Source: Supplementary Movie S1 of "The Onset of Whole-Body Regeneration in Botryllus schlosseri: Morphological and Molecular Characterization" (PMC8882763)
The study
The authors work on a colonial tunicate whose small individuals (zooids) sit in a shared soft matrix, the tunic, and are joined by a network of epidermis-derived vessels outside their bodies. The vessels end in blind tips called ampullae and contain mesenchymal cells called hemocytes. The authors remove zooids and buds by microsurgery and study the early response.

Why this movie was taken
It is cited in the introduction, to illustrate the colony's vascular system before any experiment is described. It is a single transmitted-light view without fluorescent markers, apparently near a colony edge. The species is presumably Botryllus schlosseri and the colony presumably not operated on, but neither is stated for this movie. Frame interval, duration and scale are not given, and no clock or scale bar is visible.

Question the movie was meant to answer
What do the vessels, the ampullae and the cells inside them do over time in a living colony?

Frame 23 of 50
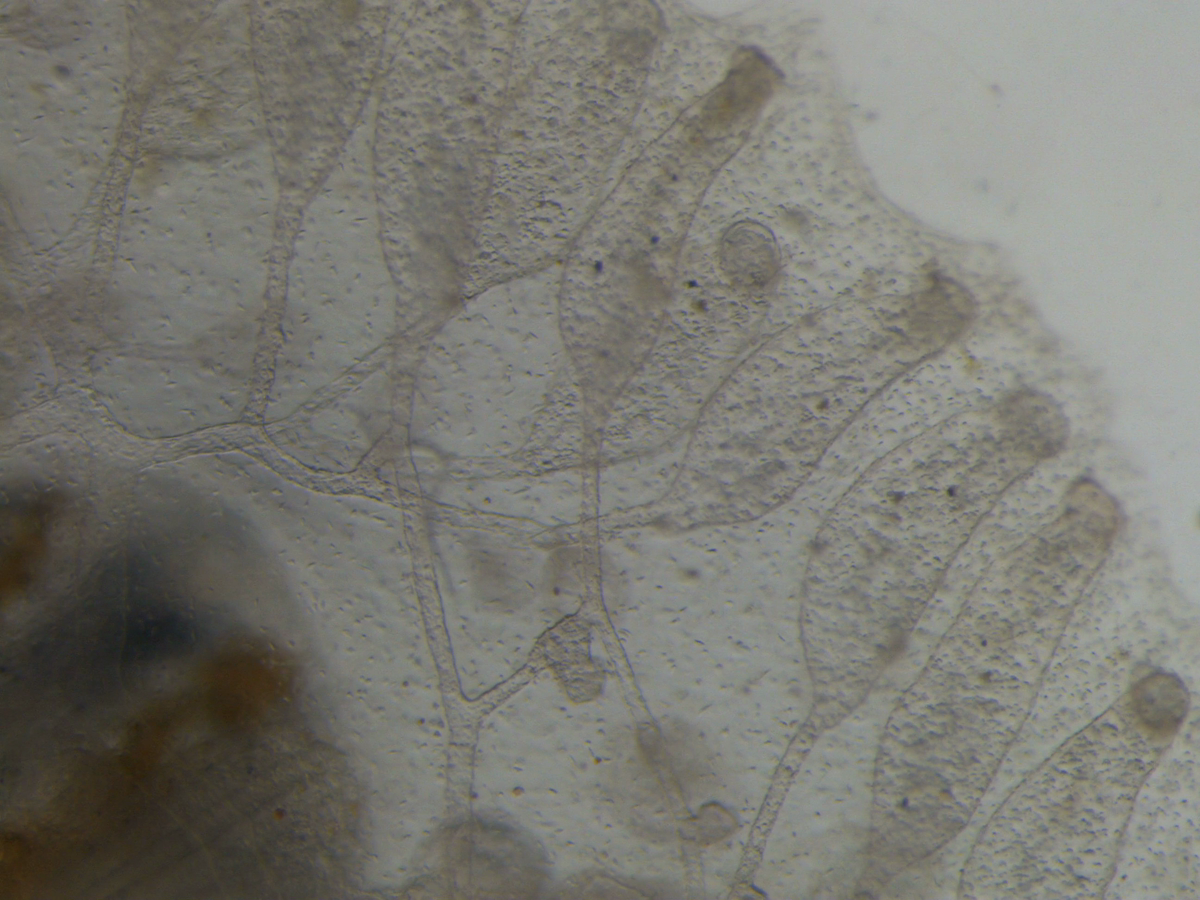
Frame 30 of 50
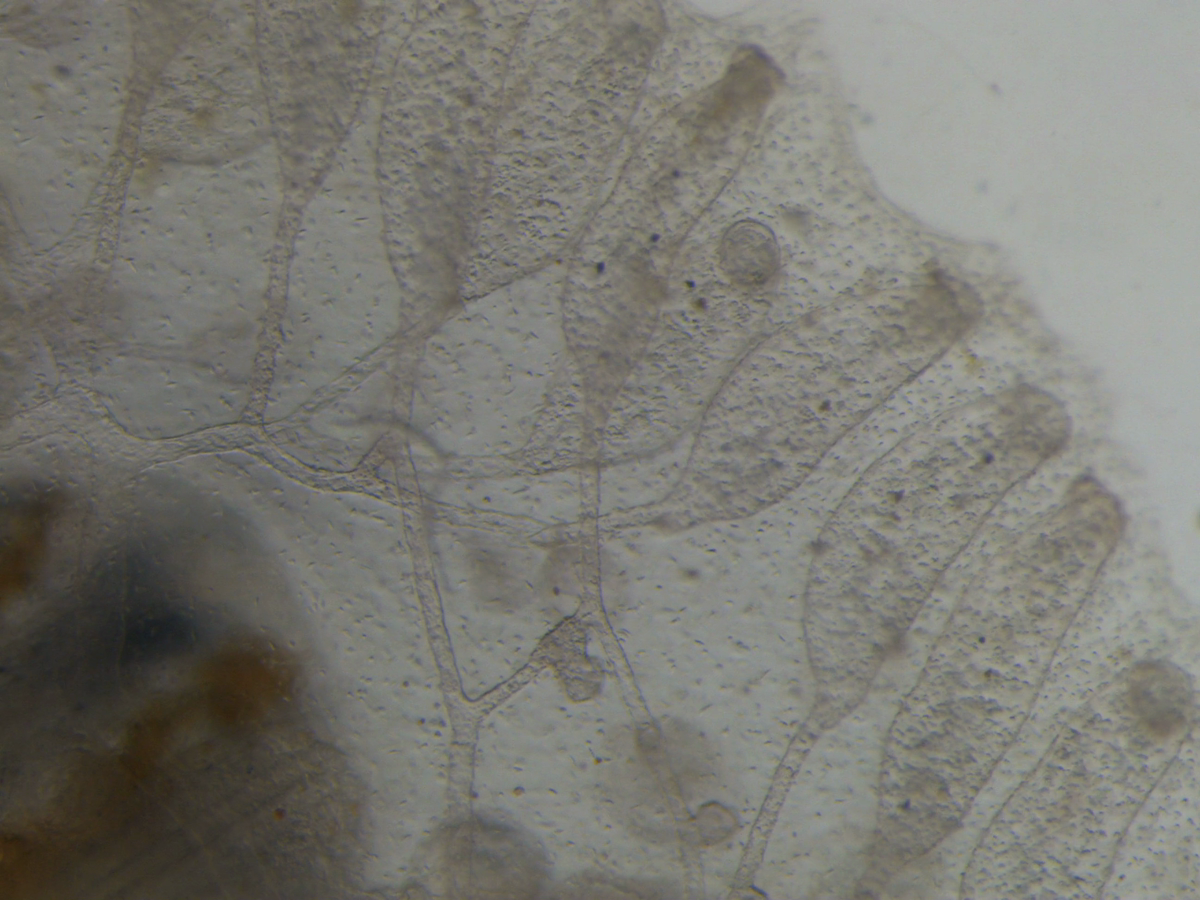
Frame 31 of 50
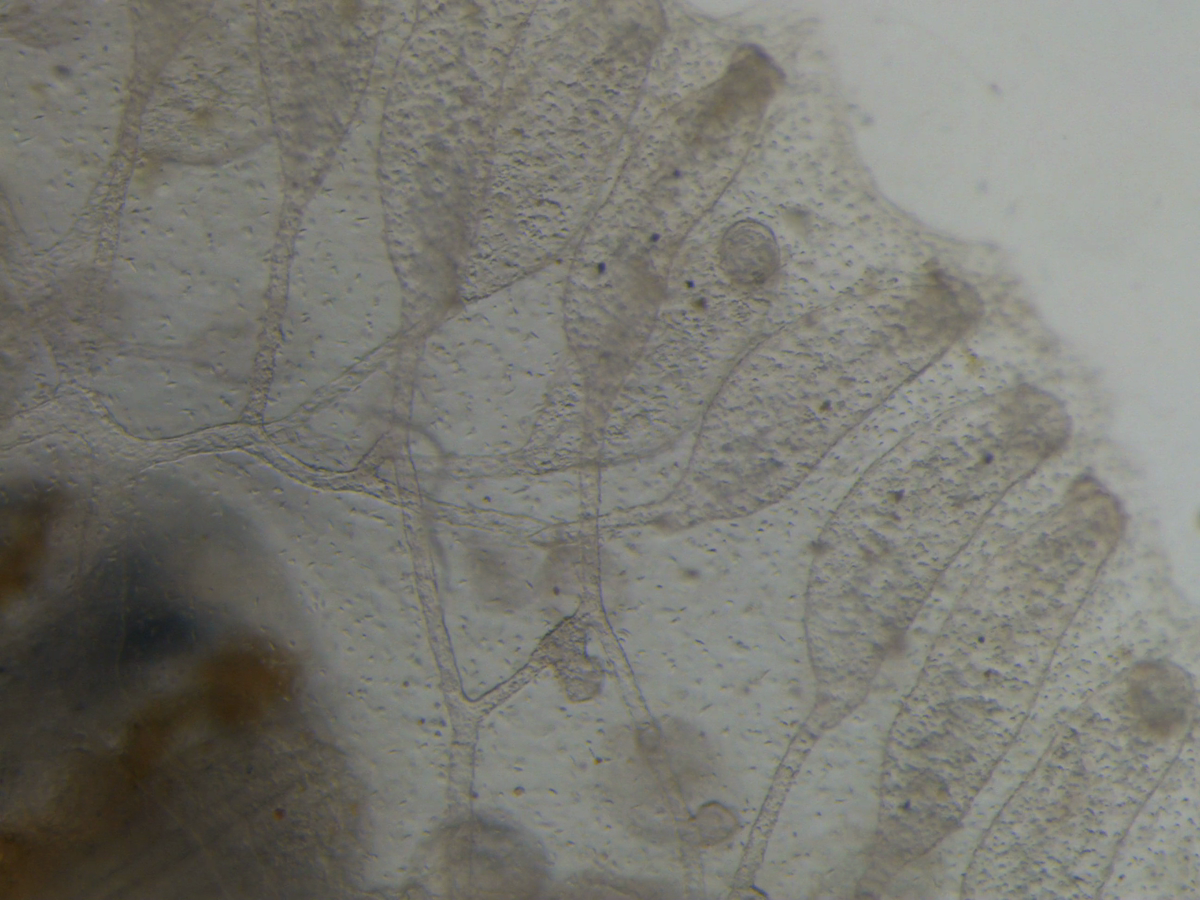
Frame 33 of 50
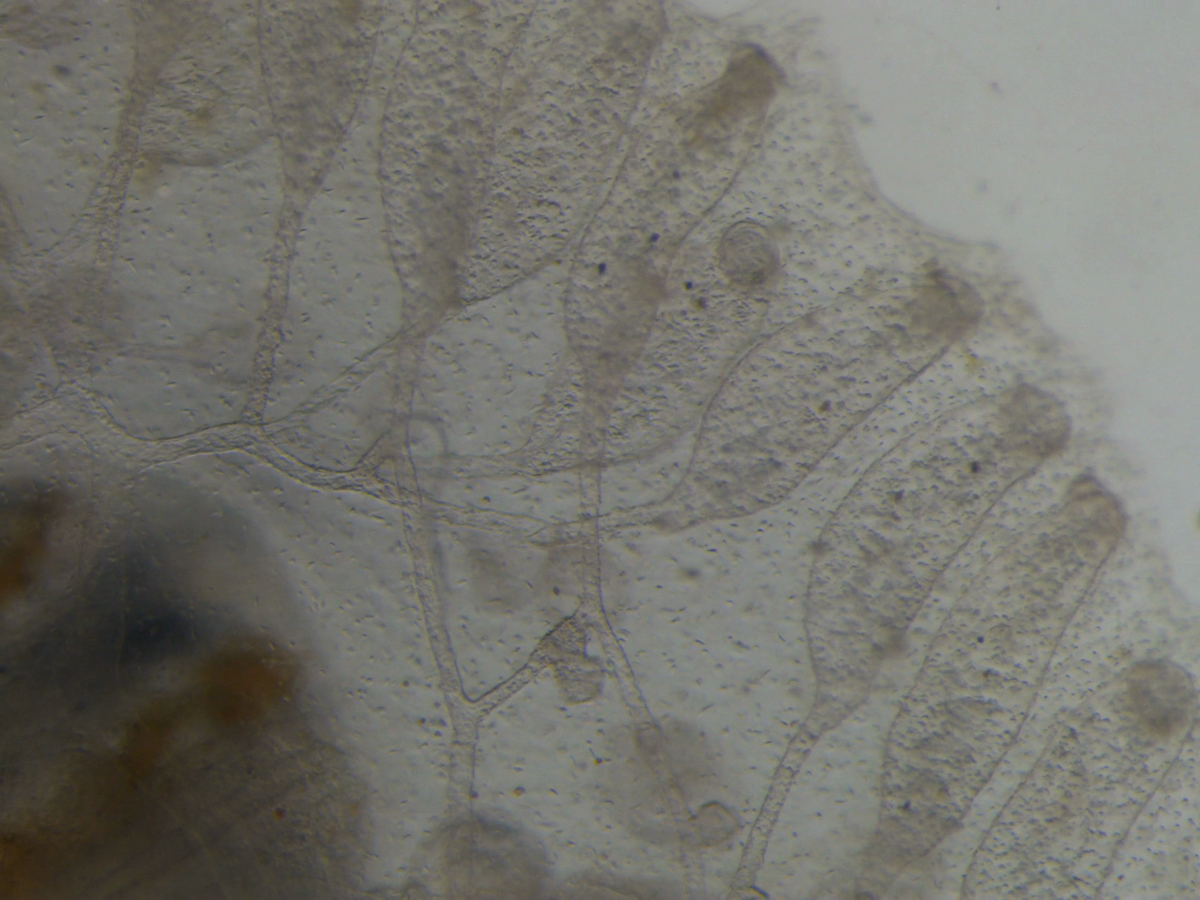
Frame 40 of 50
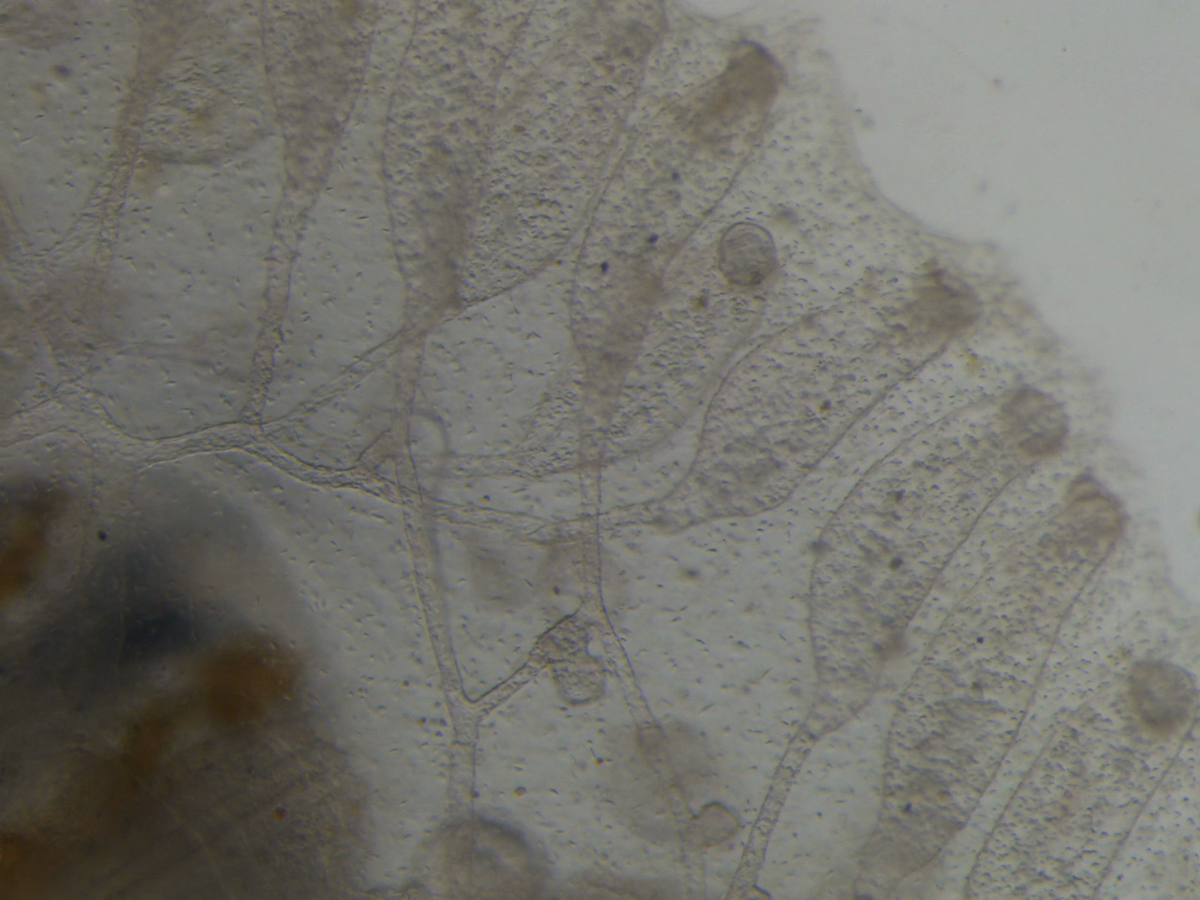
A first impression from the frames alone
Ampullae may open and close in order along the margin, as a travelling phase rather than synchrony with one late inner member. Seen: the caps in the lower and middle fan become broader and paler at about frames 22-27 and compact again near 41-43. The next ampulla up stays open longer, and the dense-tipped one farther up opens only around 27-36 and is still broad at frame 50. Tracing its walls, the ampulla with the fixed dark cells appears to continue to this tip at the tunic edge, so calling it inner, as the summary did, may be wrong. Inference: the delay could grow with position along the margin, as expected from a contraction signal passing between epithelia or from pressure arriving by vessels of different length or resistance. Known from other work: Botryllus ampullae can pulsate together, so a consistent delay would add detail about coupling.

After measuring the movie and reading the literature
Neighbouring blood-vessel tips pulse slightly out of step
In a single filmed pulse at a sea-squirt colony's edge, two of six neighbouring blind vessel tips widened a little later than the others, but the six did not open in order along the edge, so a travelling wave is not supported.

The missing test comes first: a phase relation needs many cycles, and this movie holds about one pulse of one colony. The paper's other movies opened are too slow to help.

Botryllus vessels end in blind tips, the ampullae, which squeeze and relax slowly and help move blood cells. The first reader proposed that they open in order along the colony margin, ending with a dense-tipped one. The movie has only 30 distinct images in 50 frames, with little drift and one brightness step. I traced walls across six tips and checked five with outlines carried by optical flow.

Part of the observation holds. The dense tip, A, reaches half its opening at about frame 26, against about 22-23 for B, C and D, and has not reclosed by frame 50. Its walls run past the two fixed dark cells to the margin, so the reader was right that it is not an inner ampulla.

The order does not hold. F, just beyond A, opens early, at about 16-22, although its tip is partly out of frame and one of its two walls is poorly traced. E, at the opposite end, is as late as A (about 26). B opens with C and D. So two of six tips are late, one is early, and there is no significant trend along the margin (tau -0.47, p 0.27). Six points give little power, but the two tips that break the order are the ones the proposal most needed.

There is also timing along each ampulla. In the three where a base wall was clearly traced (A, B, C), the base widens before the tip. I first read this as two chambers exchanging blood. Controls do not allow that: boxes without an ampulla give similar negative correlations (-0.48 to -0.84 in three of four), and among ampullae the effect is stable to the choice of split only in B and D. I therefore keep the wall timing and withdraw the exchange.

The source paper already describes the motion as peristaltic; its Figures 1, 2 and 7 do not show it. PMC9720745 reports slow, colony-wide synchronous contraction near 0.011 Hz. Offsets of a few frames between neighbours add a small detail. Whether they persist, and whether local pacing or vessel resistance causes them, is untested. The decisive test is a recording of many cycles, with phase measured at one fixed distance from every tip.

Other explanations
1. Travelling phase along the margin (about 7%). For: C, B, A alone look ordered. Against: F early, E late, B level with C and D; no rank trend, though with six points a weak trend cannot be excluded.
2. Delay set by vessel length, resistance or separate feeders (about 30% as a contribution, not exclusive). For: A's base is also late, and A fills net. Against: nothing direct; stalks of C, D and E leave the frame and flow speed was not measured, so untested.
3. Spread outward from the middle group B, C, D to A and E (about 10%). For: both flanks are late. Against: F, next outward, is early; its tip is cut by the frame.
4. Focus drift, brightness step or copied frames (under 3%). For: caps blur somewhat and brightness steps at 31-33. Against: wall movement of 11-24 px against drift of 0.6 px; smooth through the step.
5. Late tip belongs to another ampulla (under 3%). Against: continuous walls in a check.

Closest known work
Nearest, opened: PMC9720745. Botryllus schlosseri ampullae contract slowly (0.011 +/- 0.002 Hz, n=35 colonies) and synchronously across the colony; two ampullae 5 mm apart are plotted; attributed to vascular pacemaking. Same: a slow shared pulse. Differs: in the passages read it reports no lag between neighbours and no base-to-tip timing. What is left as new: a lag of about 4-5 frames in 2 of 6 tips, in one pulse, not ordered by position.
PMC8882763 (source, passages opened): names peristaltic movement of ampullae.
PMC13596531 (preprint, passages opened): rhythmic ampullar contraction persists under curare; vasculature period about thirty seconds mentioned; no phase between ampullae in the passages.
PMC8060491 (passages opened): vascular aging; no ampullar phase in the passages.
PMC4173039, PMC5160921: search hits only, not opened.
Older print work cited there (De Santo and Dudley 1969; Mukai 1978; Mackie and Singla 1983) was not accessible and may already describe such lags.

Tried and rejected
Results against my readings:
- My first draft claimed that base and tip exchange blood at constant total area, from correlations between distal and proximal areas. New controls weaken this: boxes without an ampulla give half-to-half r of -0.62 (tunic), -0.48 (zooid), -0.84 (water) and +0.39 (tunic2), so a negative r alone proves little. Area ranges of control halves were 3-5% in tunic and zooid but 14% in textureless water and 8-20% in tunic2, against 10-45% in ampullae.
- The negative r is robust to where the ampulla is split in 2 of 5 (B -0.79 to -0.89; D -0.97 to -0.99). C changes from -0.83 to +0.14, A from -0.25 to +0.08, E from -0.12 to -0.54. Total area is near constant in B (5%), C (7%), D (2%), not in A (25%) or E (15%). The exchange claim is withdrawn; only the timing of traced walls is kept.
- Base timing has exceptions: D240 and E150 walls, 150-240 px from the tip, are narrowest later than their tips (f26 and f21-25), and the D240 trace is poor.
- First automatic tracing jumped between lines and was discarded. The replacement follows bands drawn by eye, so it is semi-manual; B60 upper early, C45 upper late, Fb upper and D240 upper lock poorly.
- Margin-order wave rejected because of E and F. Nine searches found no paper on lag between ampullae.

